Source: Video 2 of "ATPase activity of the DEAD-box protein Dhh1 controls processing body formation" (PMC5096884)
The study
The authors use live imaging of budding yeast and purified proteins to ask how Dhh1, an RNA-binding ATPase involved in mRNA decay and translational repression, relates to processing bodies (PBs), membrane-less cytoplasmic assemblies of RNA and mRNA decay factors.

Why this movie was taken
It is the solvent-only (mock) control for a drug experiment with cycloheximide, which blocks translation. Yeast lacking their own DHH1 gene (dhh1∆) express wild-type Dhh1-GFP from a plasmid. They were starved of glucose for 30 min, a stress used to let PBs form, then mock treated with DMSO. Single greyscale panel of many cells; the signal is Dhh1-GFP, and compact bright foci of it are what the authors score as PBs. Each frame is a maximum projection of 8 z-planes 0.4 µm apart. Frames are 5 min apart (25 frames; the paper states 2 h of monitoring), played at 5 fps. No clock or scale bar is visible in the frames supplied.

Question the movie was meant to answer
What happens to the number and appearance of Dhh1-GFP foci over time after solvent alone is added?

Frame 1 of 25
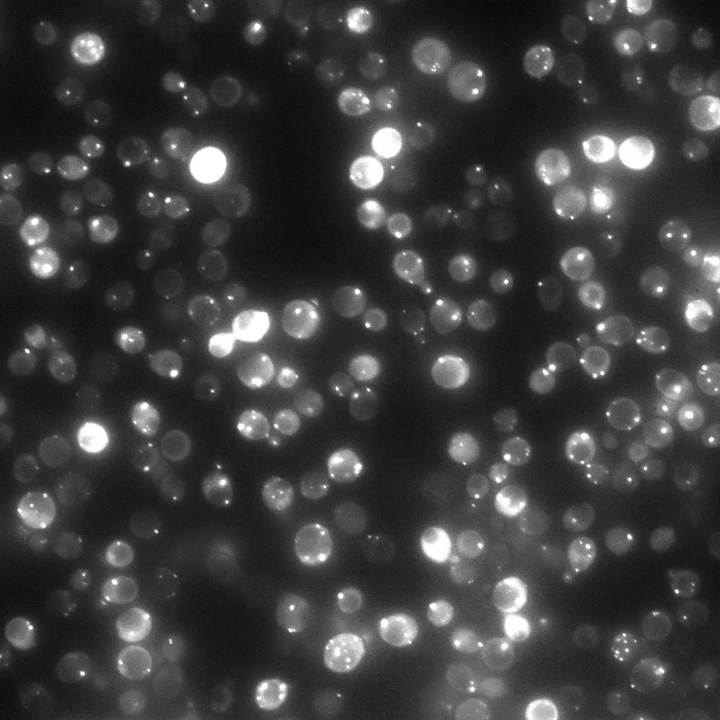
Budding yeast use Dhh1, a DEAD-box ATPase, to help take mRNAs out of translation and send them toward decapping and decay. In other work, ATP-bound Dhh1 holds RNA, and ATP hydrolysis, stimulated by Not1, lets it go. Glucose loss rapidly shuts down translation initiation, so ribosomes run off and the freed mRNAs can gather with Dhh1, Pat1 and the decapping enzyme in processing bodies. Cycloheximide would trap ribosomes on mRNA and limit that supply; here the cells get only DMSO, so the movie tests how PBs behave when starvation simply continues.

After about 30 min without glucose, the cells have already assembled PBs: most show one to a few compact Dhh1-GFP foci, and a few cells carry many small ones. Much Dhh1 remains diffuse in the cytoplasm, so assembly draws on only part of the pool. Many foci lie near the cell edge, probably because large vacuoles, seen as dim rounded areas excluding Dhh1, confine the cytoplasm to a rim. Total Dhh1-GFP differs widely between cells, plausibly through variable plasmid copy number, and the brightest cells are saturated, which could hide foci. One frame cannot show whether these PBs are still growing, stable or exchanging Dhh1.

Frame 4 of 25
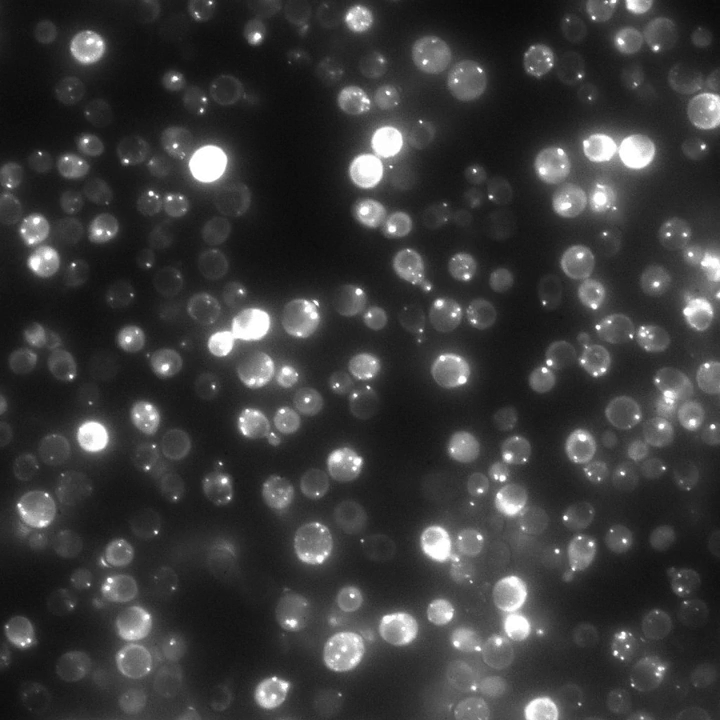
The starved cells keep their PBs over these 15 minutes, so solvent alone does not trigger dissolution. Without glucose, translation initiation probably stays low, and non-translating mRNA continues to supply Dhh1 with RNA partners; the movie does not show RNA or translation directly.

PBs are persistent but mobile. In one dim cell, the lone focus shifts along the cytoplasmic rim, and in others foci change spacing between time points, as expected for assemblies diffusing around a vacuole. A few cells end with brighter or additional foci, including a large cell that gains a strong peripheral one, so Dhh1 may still be accumulating locally. Another cell loses its only focus in the latest frame, but the 8 planes may not span a whole cell, so it could have drifted out of range. The diffuse Dhh1 pool remains substantial, and buds show no obvious growth, consistent with starvation arrest.

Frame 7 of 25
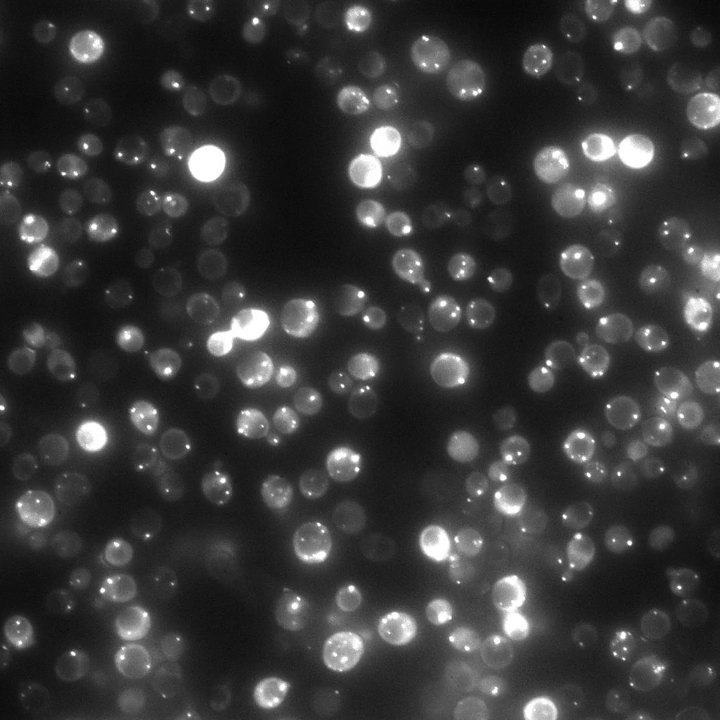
The starved cells still hold their PBs 15 minutes later, with no population-wide loss of Dhh1-GFP foci. This suggests that continued glucose loss keeps mRNA available for Dhh1 and that DMSO does not disturb the assemblies.

Individual counts fluctuate because PBs move. One mid-sized cell shows no clear focus, then one at its edge, then none, then one at nearly the same edge again. A PB drifting in and out of the imaged depth explains this more simply than repeated dissolution and reassembly, and it supports the earlier caution about apparent loss. It also weakens isolated gains as evidence of growth.

In another cell, separate foci change position and end as one large, bright focus. They may have coalesced, but PBs stacked in depth would look the same in a projection. A large neighbour of this cell also gathers its foci on one side. Diffuse Dhh1 remains substantial, so PBs coexist with a soluble pool, and small buds still show no clear growth.

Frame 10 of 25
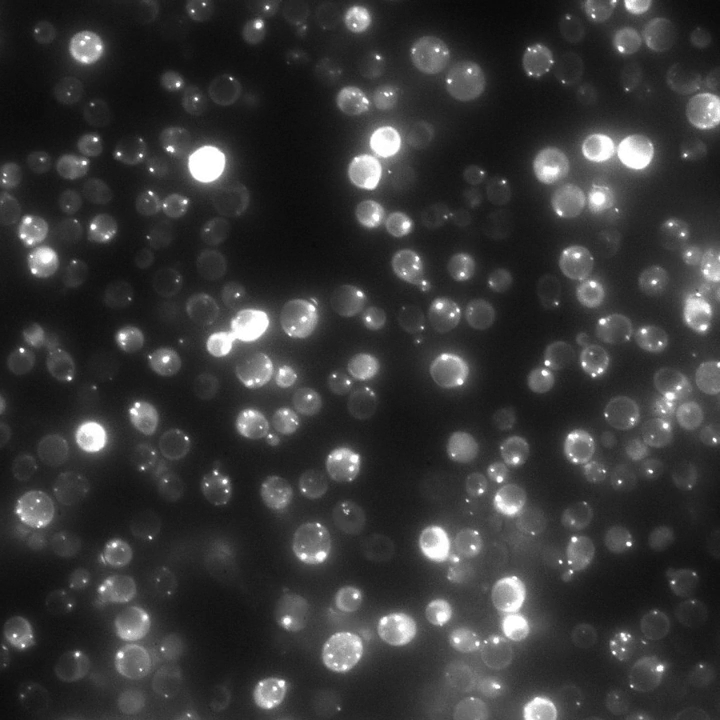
The starved cells keep their PBs through another 15 minutes in DMSO, and the diffuse Dhh1-GFP pool also remains, so the number of PBs per cell shows no clear trend. The persistence fits continued supply of non-translating mRNA, although Dhh1 exchange between PBs and cytoplasm cannot be read from these images.

PB mobility differs between cells. The cell that ended the last interval with one large focus now carries it on the opposite side, and the focus briefly appears as two neighbouring spots before looking single again. That weakens the case for complete coalescence: PBs may be clustering or overlapping in depth, though splitting and rejoining is possible. Its large neighbour's gathered foci also separate, then end as a broad central patch. By contrast, two touching cells keep PBs beside their shared border, perhaps where cytoplasm is confined.

A small cell loses its focus, then shows one again, first at a different edge, again favouring movement through depth over dissolution.

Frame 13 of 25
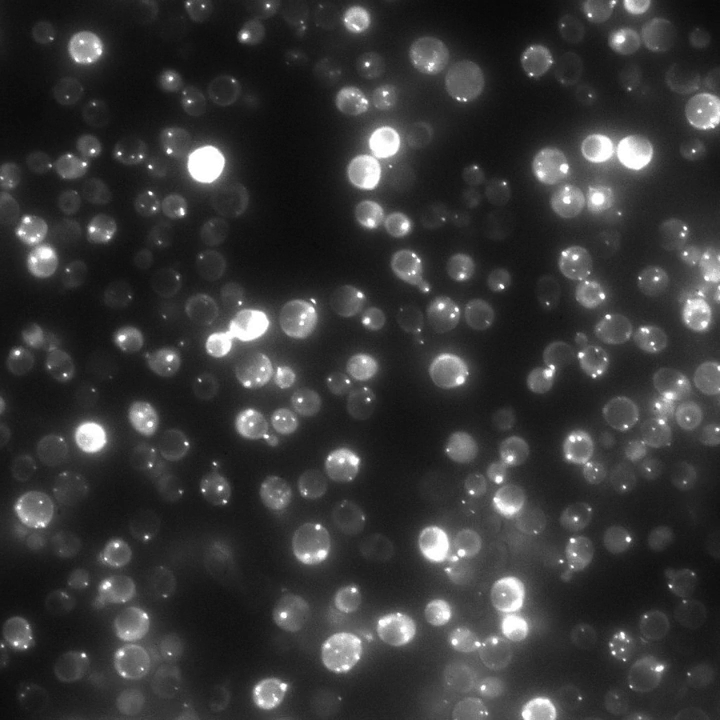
The starved cells still keep their PBs about an hour into the recording, so prolonged glucose loss with DMSO neither dissolves them nor drives all Dhh1 into them: diffuse Dhh1-GFP persists, and focus number shows no clear population trend.

The two neighbours followed earlier show how motile the PBs are. In the larger cell, the broad central patch gives way to one compact focus at the edge for two time points; by the end a large focus lies on the opposite side, with several small ones elsewhere. The patch was therefore probably a PB blurred by depth or motion. Its neighbour's large PB moves inward and ends beside a smaller focus, so these PBs have not fused stably.

A third large cell offers the best candidate for fusion so far. Two foci near one end of its cytoplasmic rim are separate at first, touch five minutes later, and then form one rounder focus, brighter than the larger of the two was, for two time points. Two PBs may have merged there, although one could still lie behind the other.

The two touching cells keep PBs near their shared border, although one shifts inward and returns, suggesting loose confinement. Buds still show no clear growth.

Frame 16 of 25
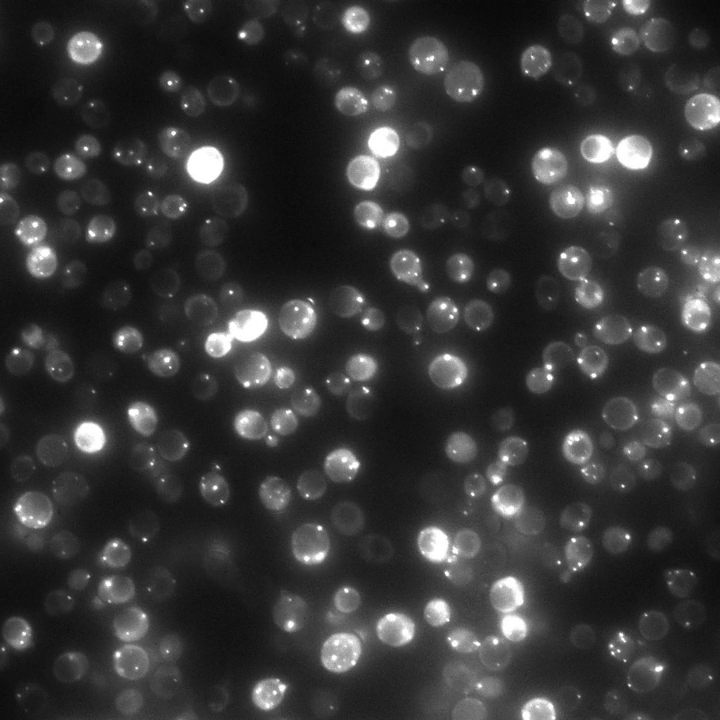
The starved cells keep their PBs to about 75 minutes in DMSO, with diffuse Dhh1-GFP still present and no clear shift in focus number. Ongoing glucose loss probably keeps untranslated mRNA available to Dhh1, so PB persistence remains the baseline for judging cycloheximide.

The larger of the two tracked neighbours again shows PBs travelling: its dominant focus sits on one flank, then the other, then becomes a broad patch, and ends as a compact focus near another edge. This repeat supports blur from depth or motion. In its neighbour, foci pair up and end as an irregular cluster, still without clear fusion. The paired rim foci that became one in the last interval stay single throughout this one, which keeps fusion possible there.

The PBs at the border of the two touching cells appear joined, then separate, as expected if each cell holds its own and they only overlap in projection. A large, bright cell regains a compact second focus on its cytoplasmic rim, away from the first, for three time points. The rim held a focus near that place in the previous interval and only a diffuse brightening at the start of this one, so a PB blurred and then sharp again is likelier than new assembly.

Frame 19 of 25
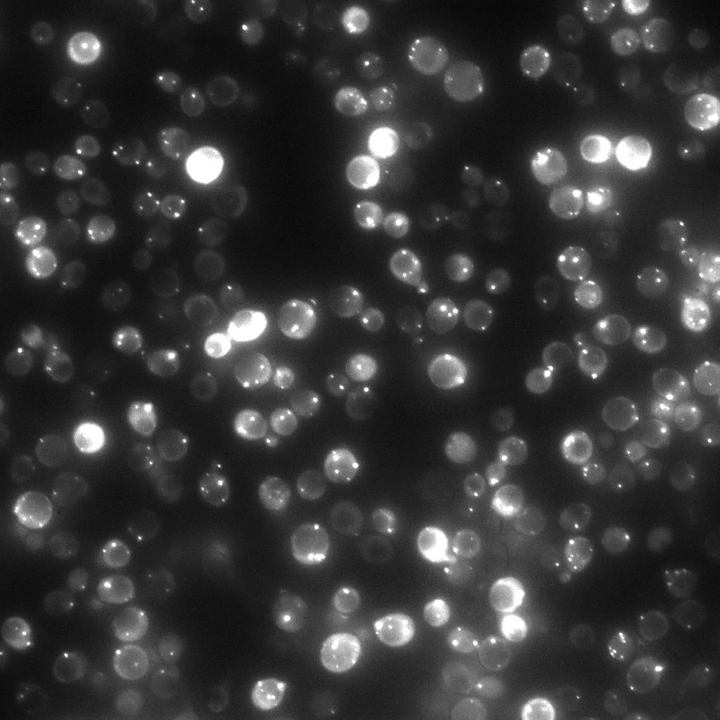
The starved cells keep their PBs to about 90 minutes in DMSO, alongside a persistent diffuse Dhh1 pool, and focus number shows no clear population trend. This again fits a continuing supply of untranslated mRNA.

One large cell keeps its PBs gathered on one side, where two or three foci become a tight row that holds over the last two time points. They still do not round up into a single body, so close contact alone does not bring visible fusion within ten minutes; unresolved exchange or slow merging remains possible. A smaller cell nearby ends with about four well-separated foci, some of which probably overlapped before.

A cell bearing PBs appears in a previously empty gap within five minutes and stays. It is too large and too sudden to have grown there, so it probably settled from the medium, adding foci to the field without new assembly. Its dim neighbour shows a focus at its edge, then only a faint one, then none, again consistent with drift through depth.

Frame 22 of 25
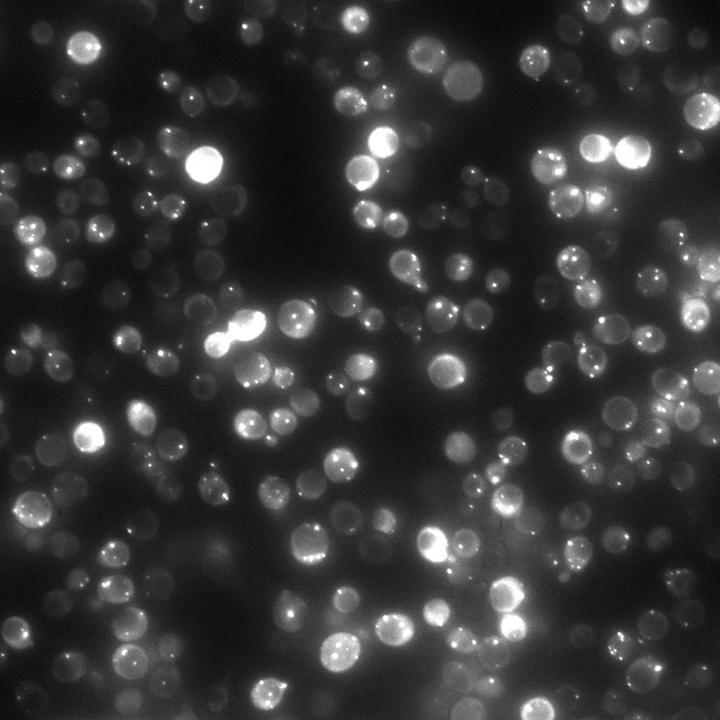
The starved cells keep their PBs to about 105 minutes in DMSO, with diffuse Dhh1 still present and no obvious population-wide loss, so the mock baseline holds.

PBs in these cells meet without obviously merging. In one large cell, a gathered patch gives way to two big foci on opposite flanks; five minutes later these sit side by side near the centre, and then several foci are spread out again. Another cell keeps two similar foci next to each other throughout, still resolved after 15 minutes. The cell with the tight row also keeps it, now as a longer string of distinct foci along one edge. Either these PBs fuse slowly, or they lie at different depths and never truly touch.

One large, evenly labelled cell starts with a bright focus at its edge, has a single one near its middle five minutes later, and then shows no compact focus for two time points, only faint haze at one edge. Real dissolution is possible there, but drift beyond the imaged depth remains plausible, especially as most neighbours keep theirs.

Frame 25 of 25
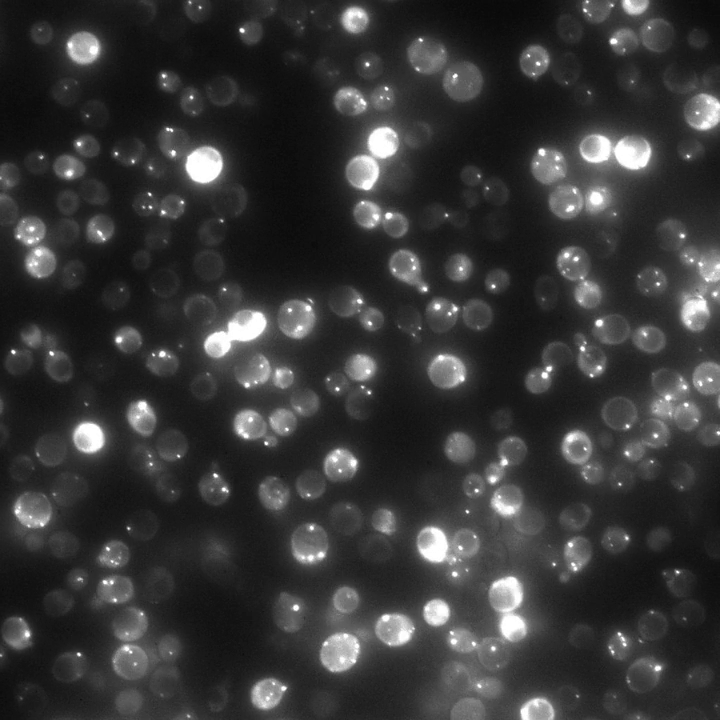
The starved cells keep their PBs to the end of the two-hour recording. Most still carry compact Dhh1-GFP foci beside a diffuse pool: 354 foci stood out from their surroundings in the first frame and 325 do in the last, while the diffuse signal fades by about 15%, probably mostly through bleaching. Neither DMSO nor imaging therefore causes widespread dissolution. The persistence probably reflects ongoing supply of untranslated mRNA, but steady foci could still be exchanging Dhh1 and RNA.

The large, evenly labelled cell that had lost its foci shows a bright one at its edge five minutes later, almost nothing at the next time point, and then a bright pair. Such quick returns at full brightness favour movement through depth over repeated dissolution and reassembly.

One cell's edge focus resolves into adjoining spots, then looks single and large for the last two time points. This could be fusion, but overlap in depth is not excluded, and elsewhere the row of PBs along one edge remains resolved. A four-focus cell keeps its main foci separate. Stable PBs are thus the baseline for cycloheximide: widespread loss there could not be blamed on solvent or time.

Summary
Dhh1 binds mRNAs that have left translation and, in other work, releases them when Not1 stimulates its ATPase. Glucose loss blocks initiation, so ribosomes run off and Dhh1, decay factors and mRNA can assemble into PBs. By the first frame, after about 30 min of starvation, most cells already hold one to several Dhh1-GFP foci beside a substantial diffuse pool, often in a cytoplasmic rim probably set by the vacuole, which swells in starved yeast [PMC4811765].

The cells keep these PBs for 2 h in DMSO. At 30, 60, 90 and 120 min foci remain widespread, and Dhh1 never becomes wholly condensed. Untranslated mRNA probably continues to sustain them, though RNA, translation and Dhh1 exchange are not visible. Within cells, PBs move, cluster and separate between 5-min frames, and some vanish and return at full brightness, probably by moving through depth. Close PBs often stay resolved, but in one large cell two rim foci meet at about 50 min and remain a single focus to the end, the best candidate for stable fusion. Small buds show no clear growth, consistent with starvation arrest.

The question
After solvent alone, Dhh1-GFP foci persist. Sharp foci standing well above their surroundings number 206, 210, 215, 222 and 192 in frames 1, 7, 13, 19 and 25. The same count in the paired cycloheximide movie falls from 144 to 26 within 30 min and to 4 by the end, so the method detects loss when it happens. The small late dip here accompanies about 15% fading of the diffuse signal, so bleaching may explain it. Individual cells gain, lose or regroup foci, and some dim cells end with fainter or no visible foci, where bleaching or drift in depth could contribute.

The movie answers the question clearly for number and general appearance. Absolute counts per cell are less certain, because saturated cells hide some foci and projection merges others.

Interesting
1. Neighbouring PBs mostly resist rounding up. One small cell starts with about eight small PBs, still has seven or eight at an hour, and ends with five or six, three of them in a tight row that stays resolved from frame 16 to 25. The loss could be slow coarsening or overlap. Across the field, more cells lose foci than gain them, but only slightly, so general coarsening is not shown. Confidence is low; fast 3D imaging with summed focus intensity would test it.

2. Some PBs hold a place while others roam. Two cells keep a bright focus at nearly the same edge site from frame 7 to 25, and a focus stays at a small, non-growing bud. PBs may also slow down: among the 80 most contrasted foci, the share with a focus within two pixels of the same place five minutes later rises from about 29% in the first half hour to 42% in the last. In other work starved yeast restrict mRNP movement [PMC4811765], which could contribute, as could tethering or trapping in narrow cytoplasm. Confidence in the slowing is low to moderate, because foci are not truly tracked and the mock movie with the Dhh1-DQAD mutant shows no such rise; faster tracking with vacuole and membrane markers would help.

3. Dim cells form distinct PBs, while some brighter cells look nearly even. Dhh1 abundance may not alone set assembly; RNA supply or cell state may matter. Confidence is low because of saturation. Test by integrating Dhh1-GFP at one copy and measuring foci against expression, with an Edc3 or Dcp2 marker.

